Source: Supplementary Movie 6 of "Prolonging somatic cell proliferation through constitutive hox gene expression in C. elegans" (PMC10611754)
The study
The authors change the level of hox transcription factors, mainly LIN-39, in selected somatic cells of C. elegans and follow the behaviour of those cells during larval development and in adults. One of these is the gonadal anchor cell (AC), which normally stays arrested in G1, does not express LIN-39, and fuses with neighbouring cells in the L4 stage.

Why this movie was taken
To follow LIN-39::GFP-expressing cells in an adult. The animal is aff-1(tm2214); fem-2(b245ts); zhIs150[pbx-ACELp>lin-39::gfp]. The transgene drives LIN-39::GFP from an AC enhancer; aff-1 loss blocks AC fusion; fem-2(ts) prevents fertilisation, so larvae hatching inside do not obscure the view. The adult is held in a microfluidic device at 20 °C, and recording began 24 h after L4. Top: mid-sagittal DIC section. Bottom: maximum intensity projection of LIN-39::GFP (white). One frame per 15 min; printed clock (h:min) runs from 00:00 to 72:00. Scale bar presumably 20 µm, as in the matching figure.

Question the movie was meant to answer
What happens to the LIN-39::GFP-positive cell or cells in the adult over the recording, in number, position and brightness?

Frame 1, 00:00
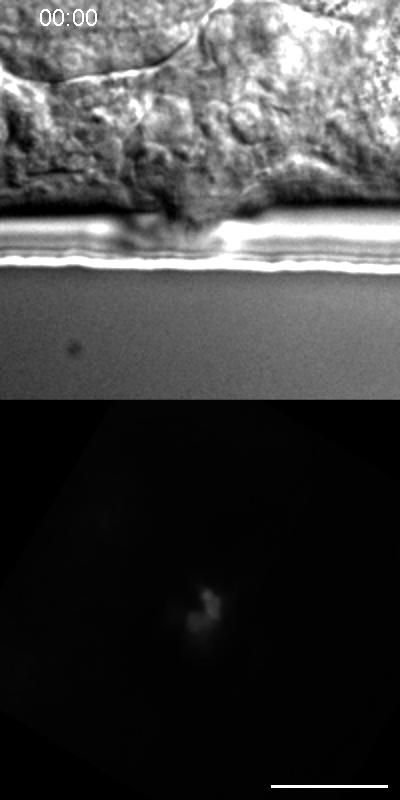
The anchor cell (AC) is a specialised somatic gonad cell of the hermaphrodite. In normal larvae it induces the vulva, breaches the basement membranes between uterus and epidermis, and fuses in L4 with the uterine seam syncytium, leaving only a thin partition that opens the uterus to the vulval canal. It does all this arrested in G1 and without LIN-39, the Hox factor that keeps the underlying vulval precursors competent and dividing. Here an AC enhancer supplies LIN-39, and loss of the fusogen AFF-1 should keep the AC a separate cell. The test is whether such a cell stays single and quiescent in the adult, or divides, moves, dies or loses expression. Blocking fertilisation keeps embryos out of view.

At the start, a day after L4, the vulva interrupts the ventral cuticle, with granular uterine tissue dorsal to it. LIN-39::GFP is confined to one small, dim cluster at the vulva, so expression remains local and persists into adulthood. The signal has at least two lobes, a brighter dorsal one and a fainter ventral one, each a few micrometres across. These are probably two or more nuclei, meaning the AC may already have divided, but a single deformed nucleus or cytoplasmic GFP cannot be excluded in this projection.

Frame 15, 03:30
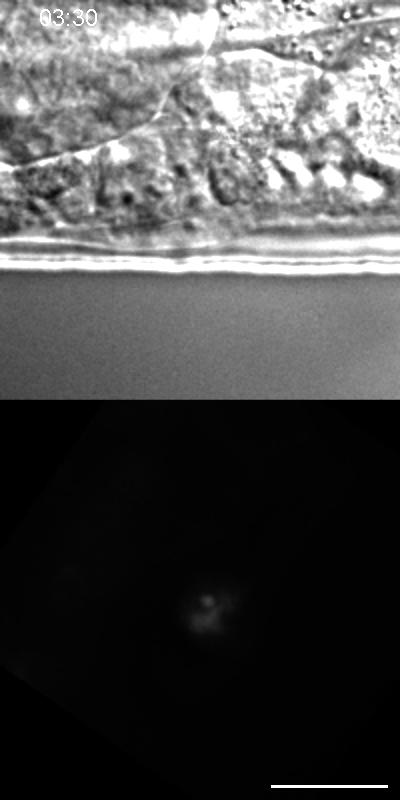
The LIN-39::GFP-positive cells hold their place and roughly their expression level over these 3.5 h, with no division, loss or departure that can be identified. The cluster stays at the vulva as a small, compact dorsal body above a broader, irregular ventral one. Because the same arrangement returns through most of the interval, the two-part structure noted at the start is stable, which favours separate nuclei, or at least separate compartments, over a passing deformation of one nucleus. The ventral part sometimes looks split, and by 03:30 a fainter patch lies beside it, but such lobes come and go as the animal shifts and the vulva leaves the DIC plane, so I would not count a new cell.

Vulval and body-wall movements probably tug and rotate the cluster. Continued signal means LIN-39::GFP is still being made or is long-lived. If the AC did divide, it most likely did so before recording, and any further cycling is slow or paused.

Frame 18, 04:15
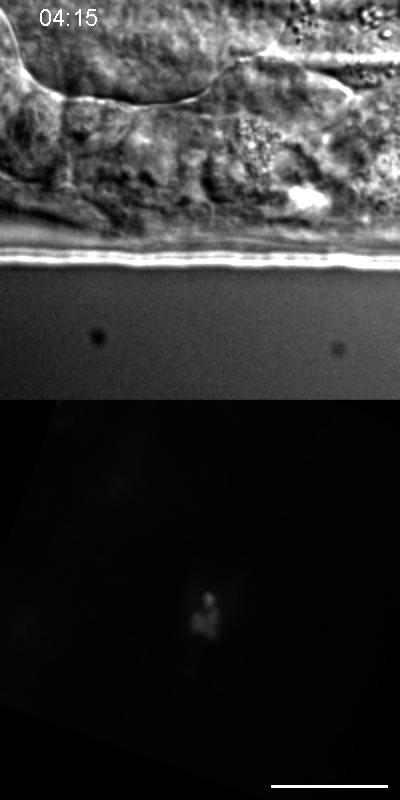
The LIN-39::GFP-positive cells remain a small cluster at the vulva, with no division, loss or departure I can identify over these 45 minutes. The compact dorsal body persists throughout, above the broader ventral one. At 04:15 the ventral part is sharper and looks notched into two closely apposed lobes, hinting at three nuclei in all. Its outline has varied like this before and total brightness barely changes, so this is more likely a better view of existing nuclei than a new mitosis.

The surrounding tissue is moving much more than the cluster is changing. At 04:00 the ridged body surface on one side of the vulva lifts from the channel wall, then lies flat again by 04:15, probably because body-wall muscle bends the animal. The cluster survives this intact, so its cells are probably attached to one another or to their neighbours. The images appear rotated and aligned, so its fixed place in view is weak evidence against migration.

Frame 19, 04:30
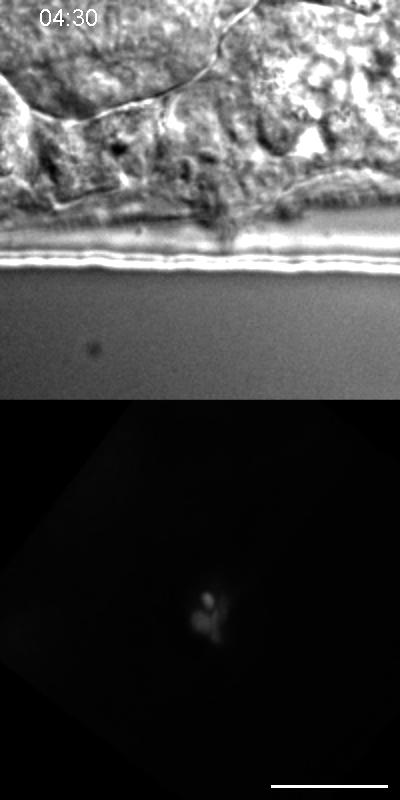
The LIN-39::GFP-positive cells stay together at the vulva, with no clear division, loss or departure in these 15 minutes. The compact dorsal nucleus-like body is now more cleanly separated from the rounded ventral one, and a faint patch reappears beside them, with a narrow extension toward the vulval opening. Because a similar patch was seen at 03:30, it is more likely a weakly expressing nucleus or some cytoplasmic GFP that certain orientations reveal than a newborn daughter cell. That slightly strengthens the case for more than two positive nuclei, but the count remains uncertain.

The animal itself has moved: the vulva is back in the DIC plane, with its tissue reaching toward the channel wall, while the ridged cuticle on one side has lifted away again. Body-wall muscle bending and rolling probably turns the cluster and so changes how its lobes overlap in projection. The cells keep their close grouping through this, consistent with firm attachment to one another or to the vulval–uterine tissue.

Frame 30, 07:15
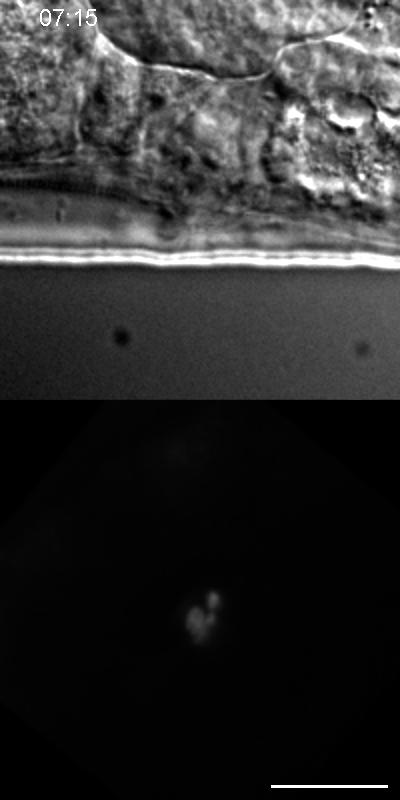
The LIN-39::GFP-positive cells remain together at the vulva for these 2.75 h, with no mitosis, death or departure I can identify. At 05:30 the signal blurs for a single frame and its peak falls, but its total hardly drops, the dorsal and ventral bodies stay in place inside a haze, and the crisp form is back by 05:45. Movement or focus explains this better than loss and resynthesis of LIN-39, or release of LIN-39 from dividing nuclei.

The compact dorsal body persists, while from 06:00 the ventral part often shows a rounder lobe beside a narrower one. By 07:15 the narrower lobe appears as a small spot between the dorsal body and the larger ventral mass. Recurrence of this arrangement modestly favours at least three nuclei, although one lobed nucleus plus cytoplasmic GFP remains possible. Total signal drifts up by roughly a quarter across the interval, so the fusion protein is beginning to accumulate; no step in it accompanies the shifting lobes, which probably reflect rotation of existing nuclei.

Body bending continues: the ventral body wall on one side of the vulva settles against the channel by 07:15, while the other side stays lifted. The cluster's cohesion through this again suggests anchorage; any cell cycling is probably slow or paused.

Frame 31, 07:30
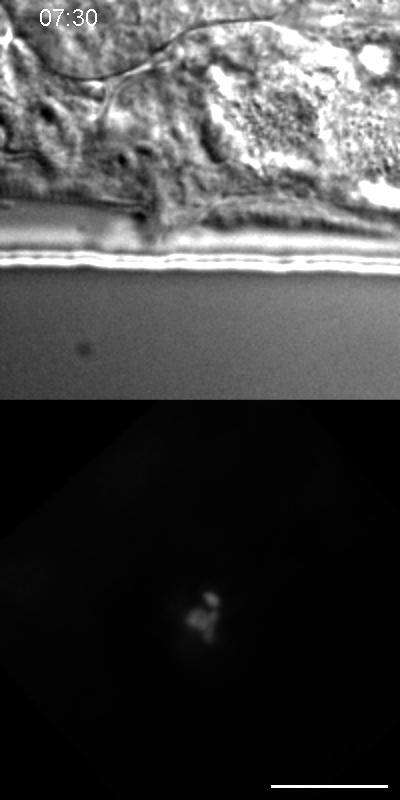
The LIN-39::GFP-positive cells stay grouped at the vulva, with no division, loss or departure I can identify in these 15 minutes. The dorsal body looks slightly elongated and tilted, while the narrower lobe that stood out at 07:15 now lies against the larger ventral mass, with a short tail toward the vulval opening. Total signal is about the same, so rotation of existing nuclei explains this better than mitosis, and three or more nuclei remains likely but unproven.

The animal has again shifted more than the cluster has. The ventral body wall now lifts from the channel on both sides of the vulva, leaving the vulval tissue reaching toward the channel wall between them, probably through body-wall muscle bending and rolling. The coarse granular material beside the vulva has also shifted and is more exposed; it could be gut or an unfertilised oocyte, which this plane cannot settle. The cluster's cohesion through another posture change again suggests attachment to the surrounding tissue.

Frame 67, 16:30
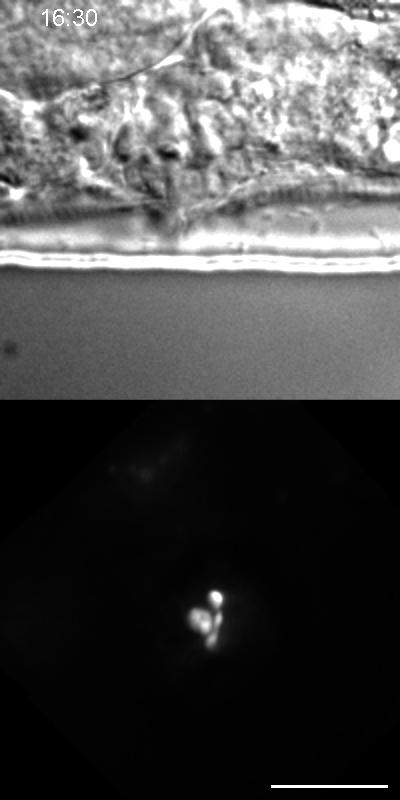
The LIN-39::GFP-positive cells are accumulating the fusion protein: total signal climbs steadily from the start of this interval, has about doubled by 12:00 and is roughly three times its 07:30 level by 16:30. The AC enhancer is therefore probably still active in the adult, with synthesis outpacing turnover. The slow rise across several postures argues against a passing focus effect, although a faint dorsal patch, probably gut autofluorescence, also emerges late, so some imaging contribution is possible.

The cluster now resolves into a compact, very bright dorsal body, a larger rounded ventral one nearly 4 µm across, and a narrow beaded strand beside it. The ventral body has a dimmer centre in the clearest views, probably a nucleolus. At least three nuclei now looks more likely, perhaps four if the beads are separate, and a single lobed nucleus less so. These parts were discernible earlier and stay recognisable throughout, and at no point does LIN-39 leave the nuclei, as it should when their envelopes break down. Brightening and better separation therefore explain the view without new mitoses. The cluster remains at the vulva through repeated body bending, without dispersal or loss.

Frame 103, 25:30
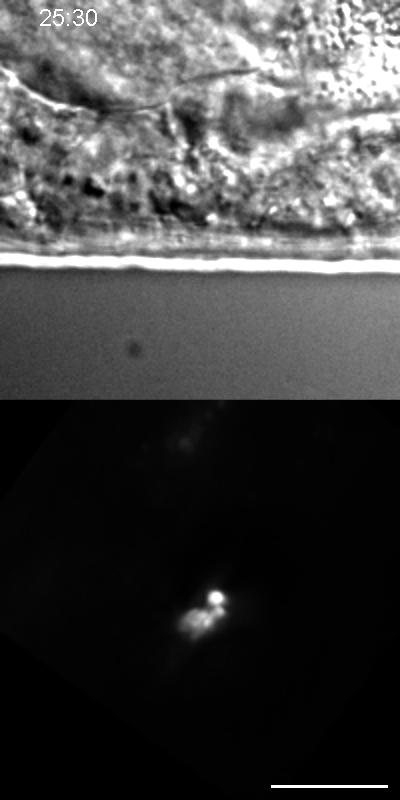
The LIN-39::GFP-positive cells keep accumulating the fusion protein, but more slowly: total signal rises by only about a quarter between 16:30 and 25:30, so synthesis still slightly exceeds turnover and no true plateau is reached. The bright dorsal body, rounded ventral body and narrow beaded strand stay recognisable throughout. That persistence strengthens the case for at least three separate nuclei and shows that none goes through mitosis here. It does not show quiescence, because interphase nuclei preparing to divide would look the same. In some views after 22:30 the ventral body looks two-lobed, so a fourth or fifth nucleus may lie within it. The dorsal body lengthens around 22:30 but is a single round body again afterwards, so I see no mitosis there.

At 25:30 the arrangement looks different: a small spot sits just under the dorsal body, and the ventral mass is broader and more irregular. The animal has changed posture too, with the vulva out of the DIC plane and the ventral body wall pressed along the channel. The strand is therefore probably foreshortened and overlapping the ventral body. No cell has clearly left the cluster or lost expression.

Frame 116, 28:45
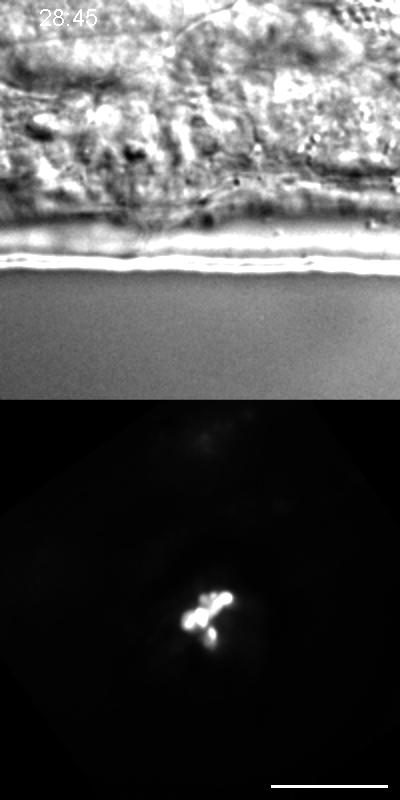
The LIN-39::GFP-positive nuclei go through mitosis together. At 26:00 the dorsal body, ventral body and strand are still compact, but from 26:15 to 26:45 LIN-39::GFP spills out and fills one sharply bounded outline about 13 by 9 µm. The area holding half the signal nearly doubles, with only a modest loss of total signal. By 27:00 compact bodies have re-formed. Defocus does not explain this: the surrounding tissue stays in focus, the dorsal patch (probably gut) stays as clear, and in blurred frames elsewhere the nuclei keep their shape inside a haze. In a larva with this transgene, in a companion movie, the AC nucleus disperses in the same way just before two nuclei appear. Nuclear envelope breakdown and reassembly is thus the best reading, completed in under an hour.

All nuclei dispersed together inside one outline, so they probably share cytoplasm, although closely packed, synchronised cells are not excluded. Four or five bodies before 26:15 become about six or seven at 27:00, including small faint ones, and two dim lobes still flank the dorsal end at 28:45. No clean doubling is resolved; some chromosomes may have segregated unequally, or nuclei may overlap. Total signal rises by about a third above its earlier level, and no cell leaves the vulval region.

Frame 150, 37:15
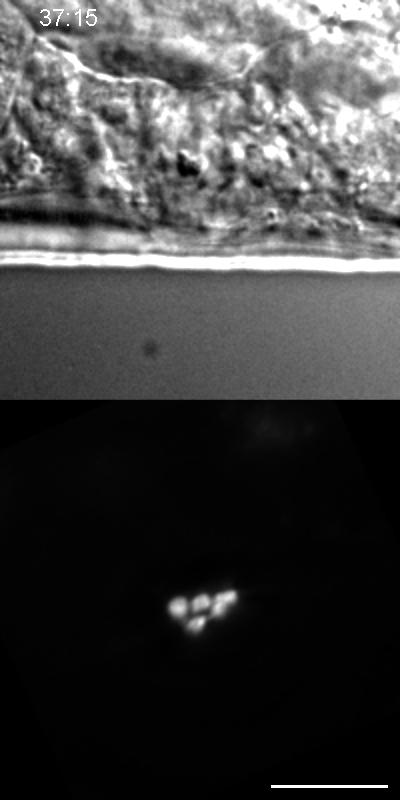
The LIN-39::GFP-positive nuclei settle and spread after the mitosis at 26:15–26:45. From 30:15 the same main set of about five keeps reappearing: two separate ventral nuclei, one in the middle, and an elongated dorsal end that by 37:15 resolves into two. Small lobes beside the dorsal end remain visible into the 31st hour and again at times later, so a hidden small nucleus or fragment is possible. The nuclei look larger and rounder than just after division, roughly 3 µm across, as expected for daughters regrowing in interphase. An AC that divided more than once is the likeliest origin, though expression in neighbouring cells is not excluded.

The group also rearranges lastingly. Its long axis turns in one direction, from about 60° to the ventral body wall to about 15°, and its length grows from about 9–10 to 12–13 µm. A steady turn over some 7 h is unlike the brief flips caused by posture, such as the collapse to a line at 35:45. The nuclei are therefore probably being moved or pulled along the body, by cell spreading or remodelling of the tissue.

I see no second dispersal of LIN-39, death or departure. Total signal falls by about a fifth, mostly before 33:00, but expression remains strong.

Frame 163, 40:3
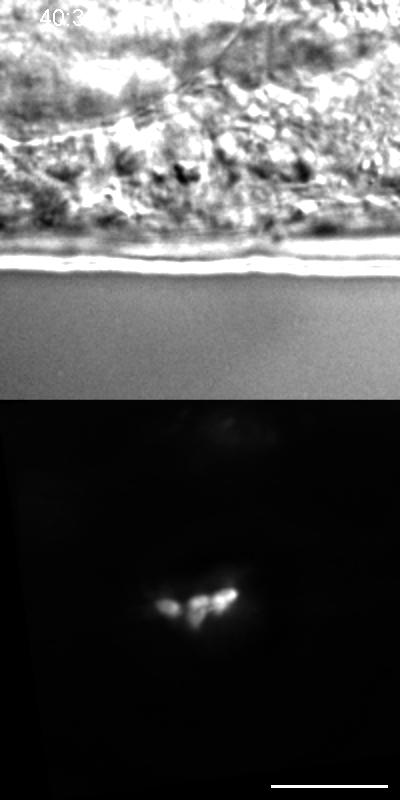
The LIN-39::GFP-positive nuclei stay about five in number and keep the same neighbour relations through roughly 40:30, with no mitosis, death or loss of expression that I can identify. One nucleus sits at one end, two lie in the middle and two at the other end. The middle pair closes into a near-single row by 38:15–39:00, reopens at 39:30, closes again at 40:00 and reopens by 40:30. A reversible change like this fits the animal rolling in the channel, and it supports the five-nucleus count, because the same set reappears each time.

The end nucleus is now set slightly apart and looks oval. The gap was already there at 37:45 and has not steadily widened, so I would not call it migration or an early division; the blur at 40:30 probably exaggerates its shape. Signal remains strong, so LIN-39::GFP is still being supplied or is long-lived, and the cells are probably paused or cycling very slowly.

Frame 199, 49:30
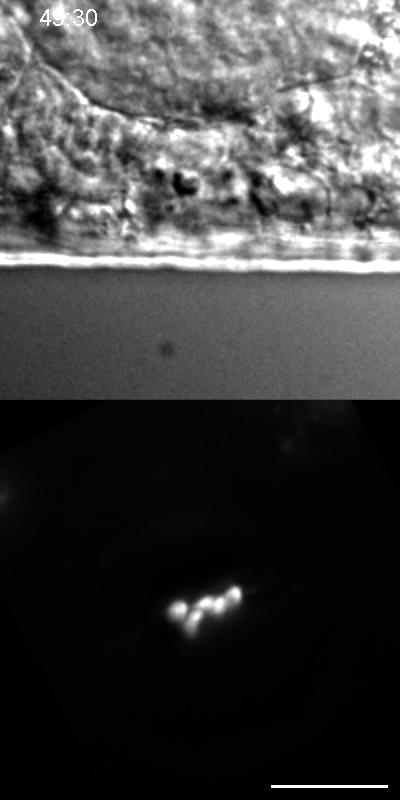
The LIN-39::GFP-positive cells remain a group of about five nuclei through these 9 h, with no mitosis, death or loss of expression that I can identify. At 49:30 all five are well resolved: a round end nucleus, a ventrally angled elongated one beside it, and a chain of three leading to the opposite end. The elongated nucleus pulls clear of its neighbour at 43:30, 46:30 and 49:30 and overlaps it more in between.

The end nucleus also alternates, oval with a wider gap in some postures, rounder and closer to the group in others. This reversibility fits animal rolling and further weakens early division as an explanation, although a sixth, overlapped nucleus is possible. Nearby organs move far more: a dark granule just dorsal to the cluster slides back and forth along the body by up to about 18 µm relative to it, as in the last 15 minutes before 49:30. It is therefore no landmark for anchorage, but the nuclei keep their order while tissue slides past.

Total signal creeps up by roughly 15%, so supply of LIN-39::GFP continues. Sustained LIN-39 is evidently not enough to keep these cells dividing rapidly now; they are probably paused or cycling very slowly.

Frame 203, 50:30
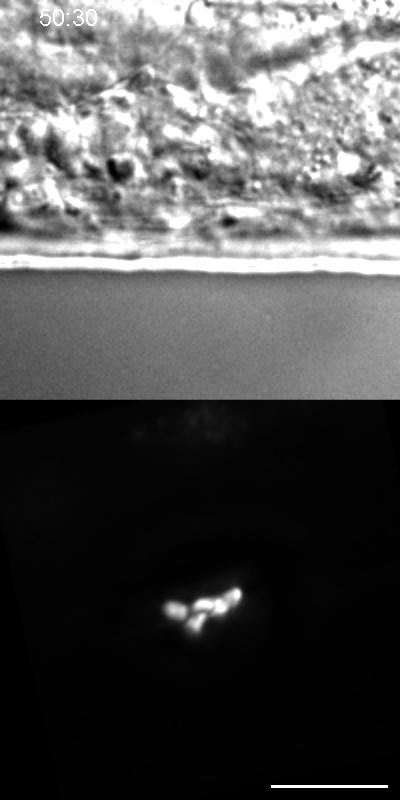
The LIN-39::GFP-positive cells remain a group of about five nuclei over this hour, with no mitosis, death or loss of expression that I can identify. The ventral nucleus stands out as a compact body at 49:45, falls almost into line with the others at 50:15, then angles away again by 50:30, while the end nucleus becomes oval. Such reversible changes again fit a turning cluster better than cell division or rearrangement.

The nearby tissue does move relative to the cluster: the dark granule shifts roughly 10 µm along the body, mostly between 49:30 and 49:45, reversing part of its earlier jump. It probably lies in tissue that can slide past these cells. The abruptness favours body movement over cell migration, though the alignment cannot show which side moved. The neighbour order survives it, so the cells still seem to be held together.

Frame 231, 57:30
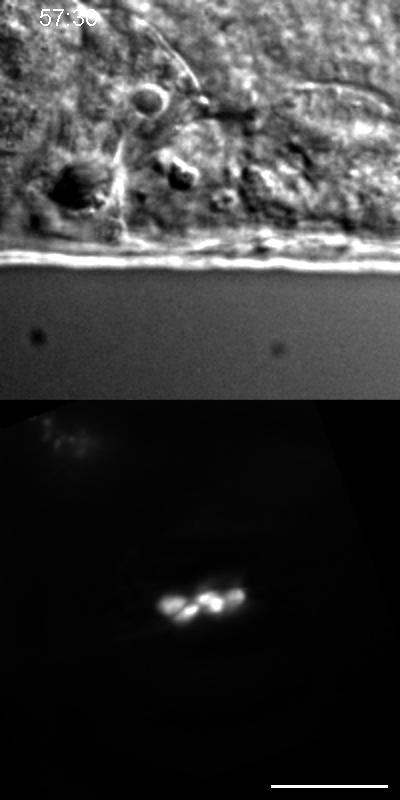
The LIN-39::GFP-positive cells remain a group of about five nuclei over these 7 h, with no mitosis, death or loss of expression that I can identify. Their arrangement hardly changes through 56:15: a rounded end nucleus, an elongated one angled ventrally, and three leading to the other end. By 57:30 the ventral nucleus has swung up beside the end nucleus, flattening the cluster into a nearly straight row, but all five can still be matched to their predecessors.

The plane through the animal changes in the same step: different tissue enters the DIC plane, and the dorsal patch, probably gut autofluorescence, shifts along the body. The dark granule had been sliding already, by as much as about 13 µm between 56:45 and 57:00, while the cluster kept its usual shape, and it moves only a few micrometres, mostly ventrally, as the row forms. So tissue sliding along the body does not by itself flatten the cluster; a roll of the animal is the likelier cause. The slightly hazier signal at 57:30 is more likely depth or movement than LIN-39 loss. Preserved neighbour order again suggests firm attachment and paused or very slow cycling.

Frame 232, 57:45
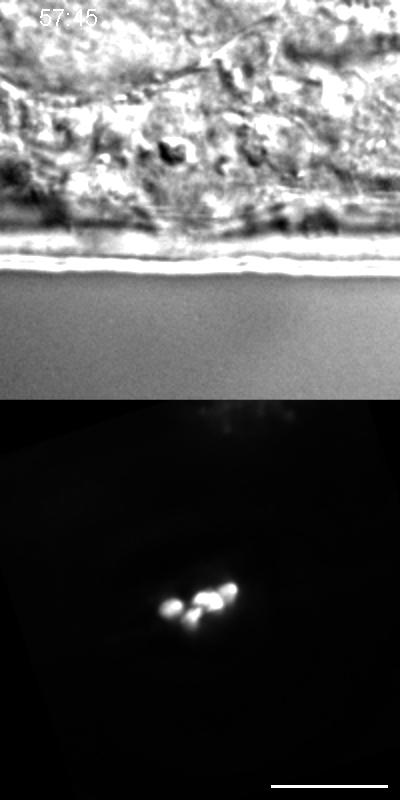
The LIN-39::GFP-positive cells remain a group of about five nuclei, with no mitosis, death or departure that I can identify. The nearly straight row of 57:30 opens again within 15 minutes. The end nucleus is rounder and separated by a gap, its neighbour angles ventrally, the middle pair overlaps in an arch, and the last nucleus stays at the far end. So quick a return in the same order fits a cluster turning with its tissue, not cells exchanging places. The signal is also crisp and bright again, supporting the view that the haze at 57:30 was depth or movement rather than loss of LIN-39.

The organs around the cluster move much further. The dorsal patch, probably gut autofluorescence, shifts about 30 µm along the body, and the large dark body and round vesicle leave the DIC plane. What is probably the same dark granule shifts only about 4 µm, mostly dorsally. Gut sliding during a roll or bend is the likeliest cause, while the cluster stays cohesive.

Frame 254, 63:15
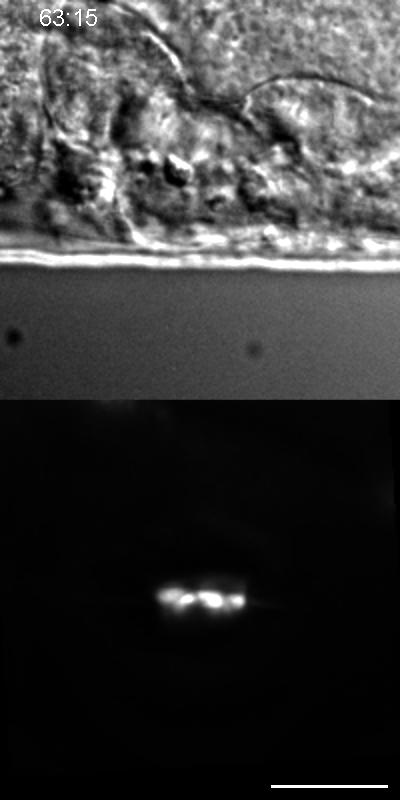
The LIN-39::GFP-positive cells remain one cohesive group over these 5.5 h, with no mitosis, death or departure that I can identify. The five nuclei keep their order through 62:15. The end nucleus dims and stretches at 59:30 but is compact and bright again by 60:30, as a change in depth or movement would produce, whereas a dying cell or one losing LIN-39 would be unlikely to recover so fast. At 63:15 the group flattens into a row with about four clear peaks and slight haze. This resembles the transient row at 57:30, so overlapping nuclei are likelier than a lost cell.

The organs slide much further than the cluster. The dorsal patch, probably gut autofluorescence, drifts about 20 µm along the body, and by 63:15 large, smooth-edged, finely granular bodies, perhaps unfertilised oocytes, enter the DIC plane. The dark granule slides back and forth over roughly 20 µm along the body and only happens to end close to where it began, so its tissue is not fixed to the cluster. Sustained LIN-39 still brings no visible cycling.

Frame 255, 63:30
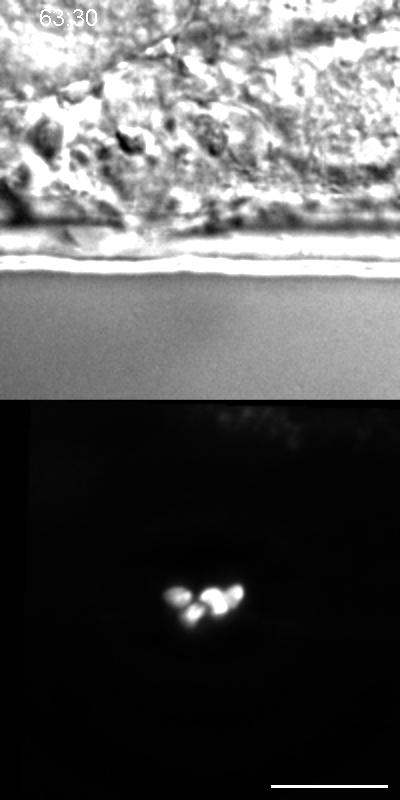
The LIN-39::GFP-positive cells are still a cohesive group of probably five nuclei, with no mitosis, death or departure that I can identify. The hazy row of 63:15 has reopened within 15 minutes: the end nucleus is a distinct oval, its neighbour angles ventrally, the middle pair overlaps in an arch, and the last nucleus stays at the far end. This repeats the recovery at 57:45, so the row was most likely a rotated view and no cell had been lost. The restored crispness also argues against LIN-39 turnover as the cause of the haze.

The surrounding organs shift abruptly. The large granular bodies leave the DIC plane, and the dorsal patch, probably gut autofluorescence, moves roughly 25 µm along the body. What is probably the same dark granule moves about 9 µm, the opposite way along the body and dorsally, continuing its back-and-forth sliding. Rolling or bending of the animal is the likeliest cause, while the cells stay attached to one another.

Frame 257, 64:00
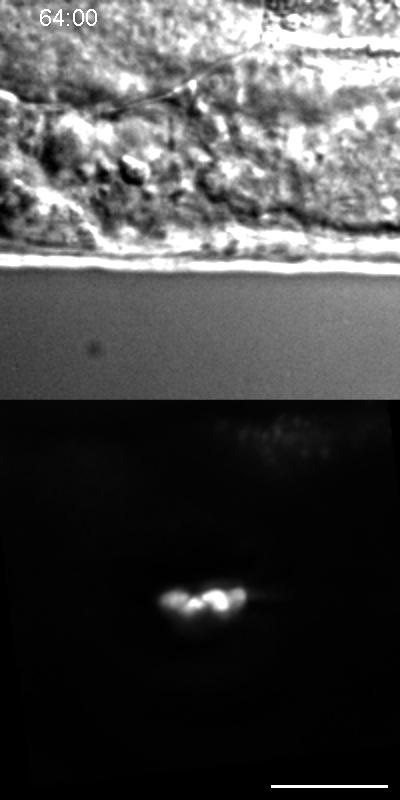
The LIN-39::GFP-positive cells remain one cohesive group of probably five nuclei, with no mitosis, death or departure that I can identify. They hold the same arrangement through 63:45, then flatten by 64:00: the ventrally angled nucleus swings up into line and closes the gap to the end nucleus, while the arched middle pair and the last nucleus keep their order. This resembles the reversible rows of 57:30 and 63:15, so turning of the cluster again explains it better than cell rearrangement. A faint streak beyond the last nucleus is more likely movement during acquisition than an outgrowing process.

The tissue dorsal to the cluster shifts in the same step. The dark granule and the dorsal patch, probably gut autofluorescence, both move roughly 3–5 µm ventrally, while the ventral body wall barely shifts. Rolling, or local compression by body-wall muscle, could bring these tissues closer together in projection. The slight haze fits that movement better than loss of LIN-39.

